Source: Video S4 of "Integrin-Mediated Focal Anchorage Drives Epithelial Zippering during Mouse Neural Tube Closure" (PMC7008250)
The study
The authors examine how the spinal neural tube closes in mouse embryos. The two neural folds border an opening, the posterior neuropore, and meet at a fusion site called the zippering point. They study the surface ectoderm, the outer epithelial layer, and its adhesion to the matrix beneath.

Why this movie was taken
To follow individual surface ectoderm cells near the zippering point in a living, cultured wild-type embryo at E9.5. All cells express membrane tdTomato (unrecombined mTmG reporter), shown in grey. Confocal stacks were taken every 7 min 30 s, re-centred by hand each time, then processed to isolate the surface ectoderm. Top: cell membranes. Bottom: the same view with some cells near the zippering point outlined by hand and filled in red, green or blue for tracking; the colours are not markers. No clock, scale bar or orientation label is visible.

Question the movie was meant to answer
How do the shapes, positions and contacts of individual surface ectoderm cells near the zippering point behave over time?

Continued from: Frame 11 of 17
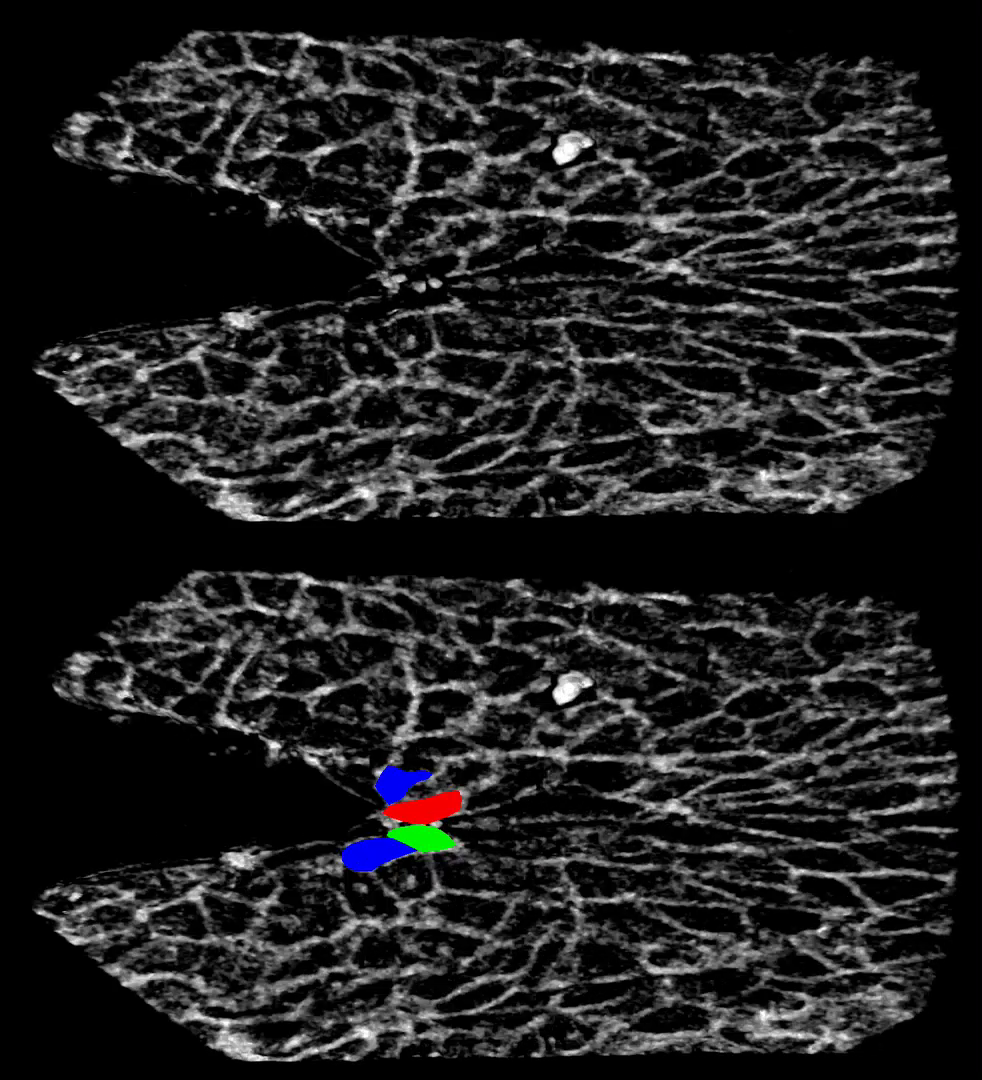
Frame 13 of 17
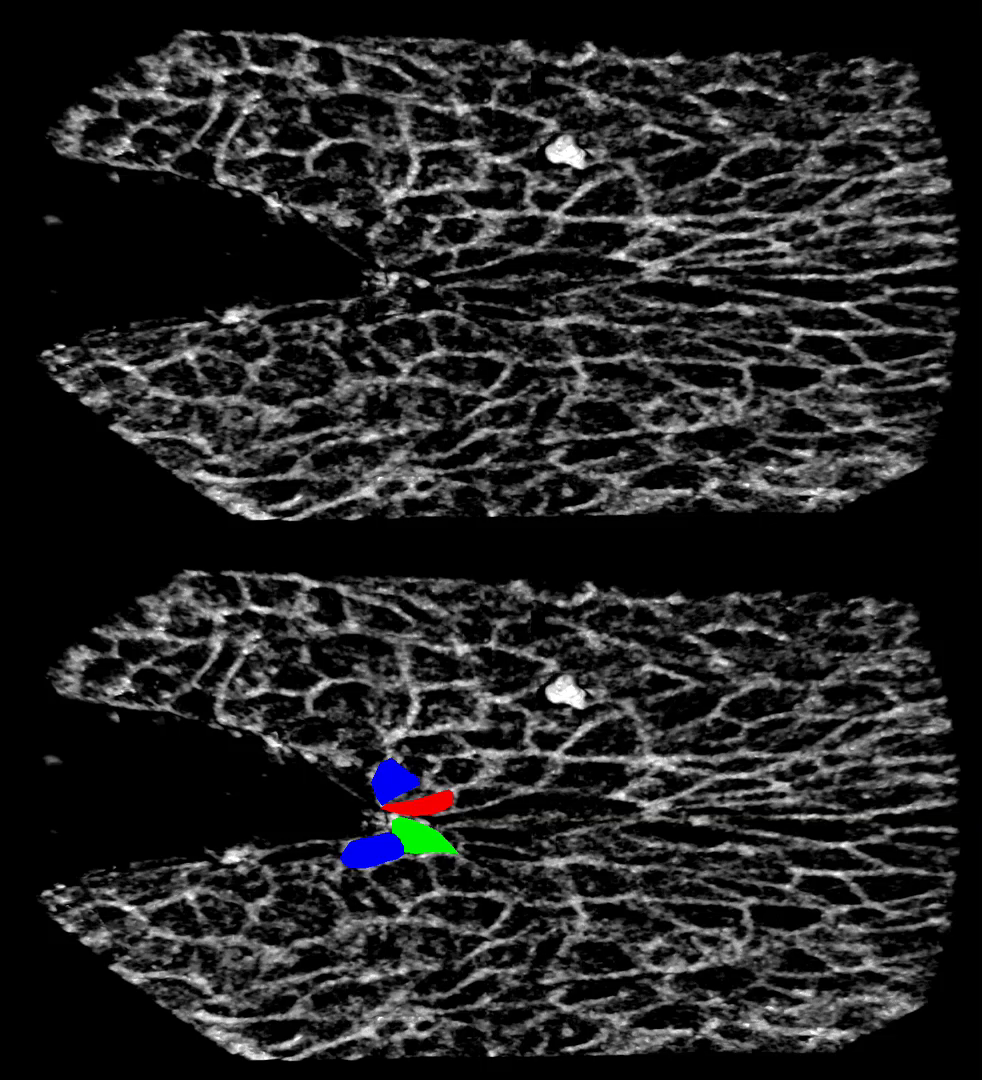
The leaders keep hold of the zippering point while changing shape in opposite ways. The first-fold leader thins to a sliver with its caudal tip still at the focus, and the opposite leader broadens across the midline axis, mostly in the second half of the interval. One cell may be yielding as the other expands or is pulled at their shared attachment, though a change in tilt or extracted depth could contribute. Their traced edges nearly abut through the middle of the interval and still come within a membrane's width at its end, so a direct midline contact remains possible.

On the second fold, the follower first extends rostrally beneath its leader, then shortens abruptly, so their long slanted border becomes a shorter, steeper one. On the first fold, the follower loses its rostral tail but still tapers to the same near-point contact. No neighbour exchange is completed. The midline spots regroup into an irregular cluster. The zipper slows: the apex advances only slightly relative to neighbouring cells, and the gap does not clearly narrow.

The rostral focus is still present but fainter against its surroundings. The membrane-rich body rounds and then becomes lobed again, so a motile cell is as plausible as a dying one.

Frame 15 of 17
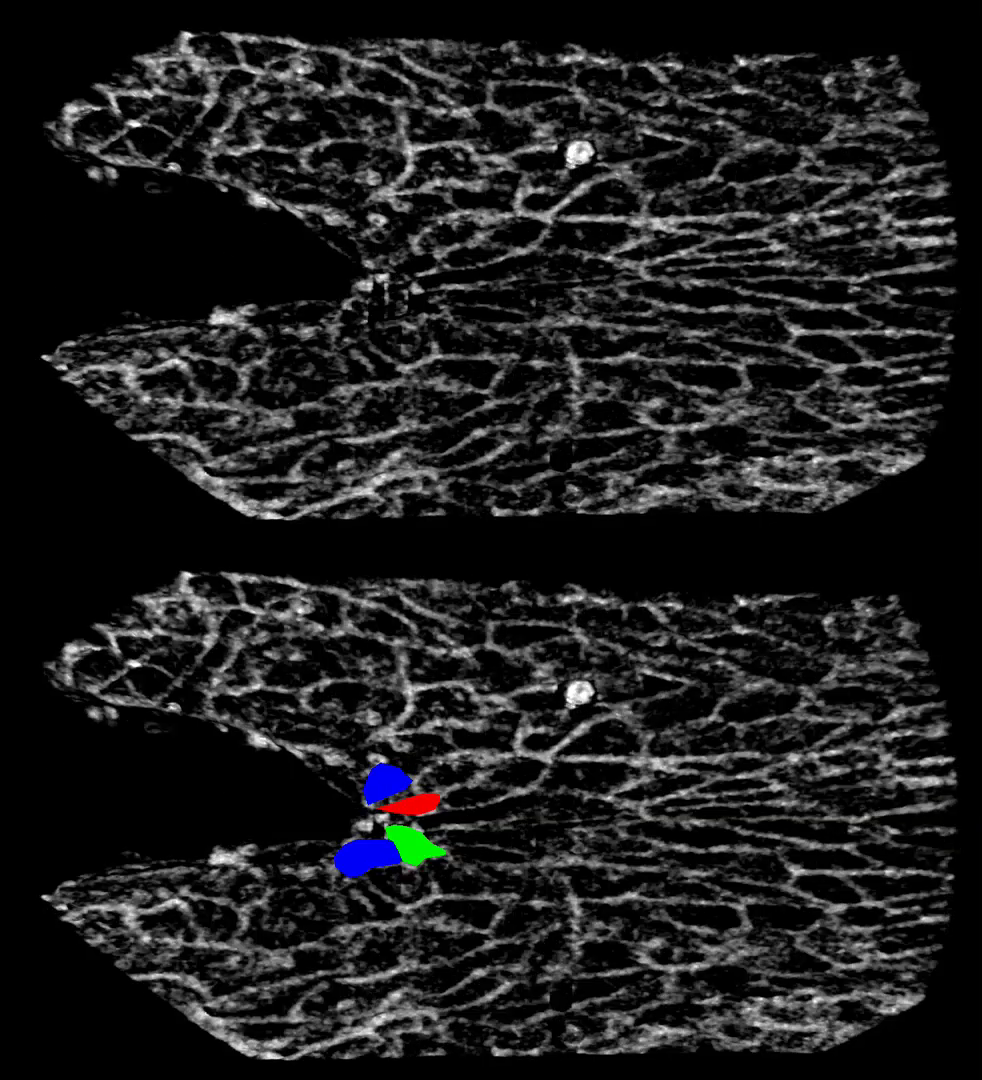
The leaders stay by the zippering point by deforming reversibly, while the apex creeps slightly farther tailward. It now lies just caudal to both leaders' tips. On the second fold, the leader first narrows as its follower extends rostrally beneath it, then broadens as the follower draws back, restoring a short, steep border. This repeats the last interval's excursion and suggests elastic give or pulsed contraction around a stable junction. Sampling is too sparse to establish a rhythm, and hand tracing of dim borders could exaggerate it.

The leaders' facing edges, nearly abutting at the start, part again by the end, so any direct midline contact was not maintained; extraction gaps between them in the last frame make this uncertain. On the first fold, the follower hollows along its rostral side, then recovers a domed wedge. Its leader shortens, with its tip slightly behind the follower's, so their point contact is less certain but no exchange is resolved. Several rounded membrane spots now cluster at the gap's apex between the folds; blebs, protrusion tips or debris could produce them.

The membrane-rich body becomes compact and round and shifts rostrally past nearby borders by about half its diameter, favouring a loose or motile cell over one fixed within the epithelium.

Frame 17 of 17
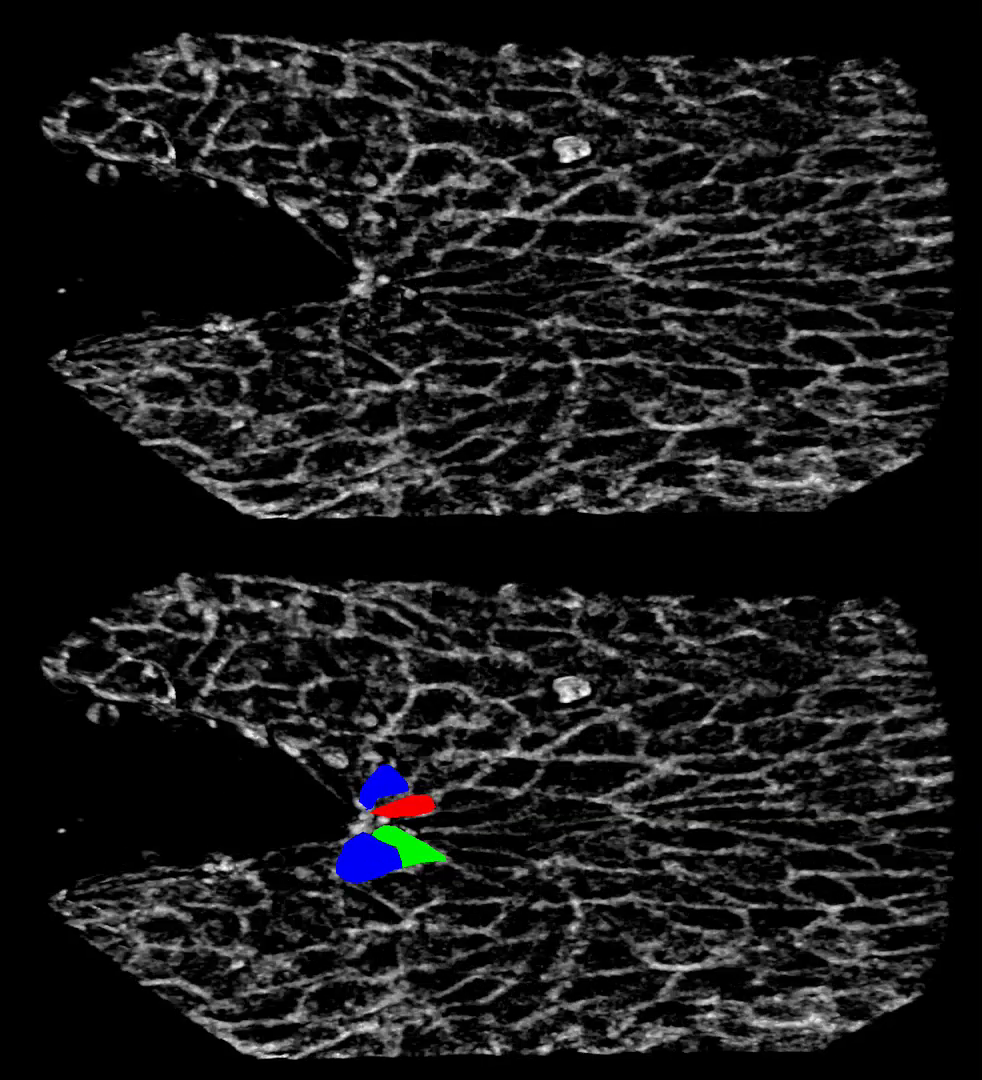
The second-fold follower now takes its place at the zippering point as the apex comes alongside it. It changes from a flat oval along the rim to a block and then a larger dome peaking near the focus. Its leader narrows and extends caudally over the follower's midline side, so their short border lengthens again into a slanted one. This again fits junctions that yield without breaking, though tilt could exaggerate the follower's growth.

On the first fold, the follower hollows again beside its leader and extends a narrow foot toward the focus, and the two are traced close together once more, so their doubtful contact was not lost for good. All four cells now crowd around one attachment, like part of a rosette. The apical spots merge into a denser cluster, probably protrusions or adhesions, though debris remains possible.

Over roughly two hours no neighbour exchange is completed, but the zipper has moved: since about 30 minutes the apex has advanced relative to surrounding cells by roughly 0.6 to 1.1 leader lengths. The first-fold cells kept pace with it. On the second fold the apex has come to lie over the follower, where the leader lay before, leaving that leader just behind but still touching the focus. A persistent shared anchorage probably accommodates this movement and deformation, but membrane label cannot identify its adhesion molecules.

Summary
The surface ectoderm zips over the mouse spinal neural tube by holding cells from both folds at one zippering point while that point moves slowly tailward. At 0 min, a leading cell from each fold meets the dense membrane focus there, with a follower behind it along each rim. By 22 min, the first-fold leader's front has alternated between pointed and blunt. The gap narrows sharply between about 22 and 30 min and only slightly afterward near its apex. From about 30 to 120 min the apex advances relative to neighbouring cells by roughly 0.6 to 1.1 leader lengths, about half of it between 45 and 75 min. The comparison with neighbours removes the effect of re-centring, although tilt makes the first 30 min hard to judge. The first-fold pair keeps pace with the apex. On the second fold the apex comes alongside the follower, leaving the leader just behind. A cell farther out on the second fold divides at about 40 min. Shared anchorage probably keeps cells joined to the moving zipper while tension or protrusions deform them; integrin β1, actomyosin cables and rim protrusions are implicated in other work (PMC13754217). Membrane tdTomato shows none of these directly.

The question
The movie answers partly. Near the zippering point, individual cells change shape repeatedly but keep their order over two hours. Both leaders remain at or beside the focus throughout (frames 1, 4, 7, 13 and 17), even as it moves. The second-fold pair's shared border narrows almost to a point, then lengthens again (frames 4 to 7), so weakened contact need not mean separation. The first-fold pair's border is about halved by frame 9 and doubtful at frame 15, but the cells are close again by frame 17, and no neighbour exchange is resolved. Both followers end beside the focus, giving a half-rosette. The leaders' traced edges nearly abut at about 75 to 90 min and part by 105 min, so a direct midline border is possible but neither clearly resolved nor maintained.

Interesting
1. The folds join the moving zipper differently. The first-fold follower borders the apex by about 30 min and tapers into the focus by 60 min, and this pair then travels with the zipper. The second-fold follower stays nearer its lateral neighbours until the apex reaches it, and crowds in by 120 min. I am moderately confident of the order, but not of the mechanism; one fold's ectoderm sliding past the other could contribute. Faster imaging of several embryos, with mosaic labelling and integrin or myosin reporters, could test it.

2. Slender midline cells converge on a second, rostral focus in closed ectoderm. It is distinct from about 40 min, brightest at about 50 to 60 min, and faint by 105 to 120 min. It may be a relic of an earlier zippering rosette that is dispersing, though the label dims overall. I have low confidence in that origin. Tracking cells for longer as the zipper moves away, with staining for junctions and matrix adhesion, would show whether such foci persist.

3. A compact, membrane-rich body on the first fold alternates between rounded and lobed shapes. It mostly moves with the tissue, then shifts past neighbours by about half its diameter between 90 and 105 min. It could be a motile phagocyte, a dying cell or loose debris; the shape changes are clear, but its identity is unknown. Macrophage and cleaved-caspase markers would separate these possibilities.

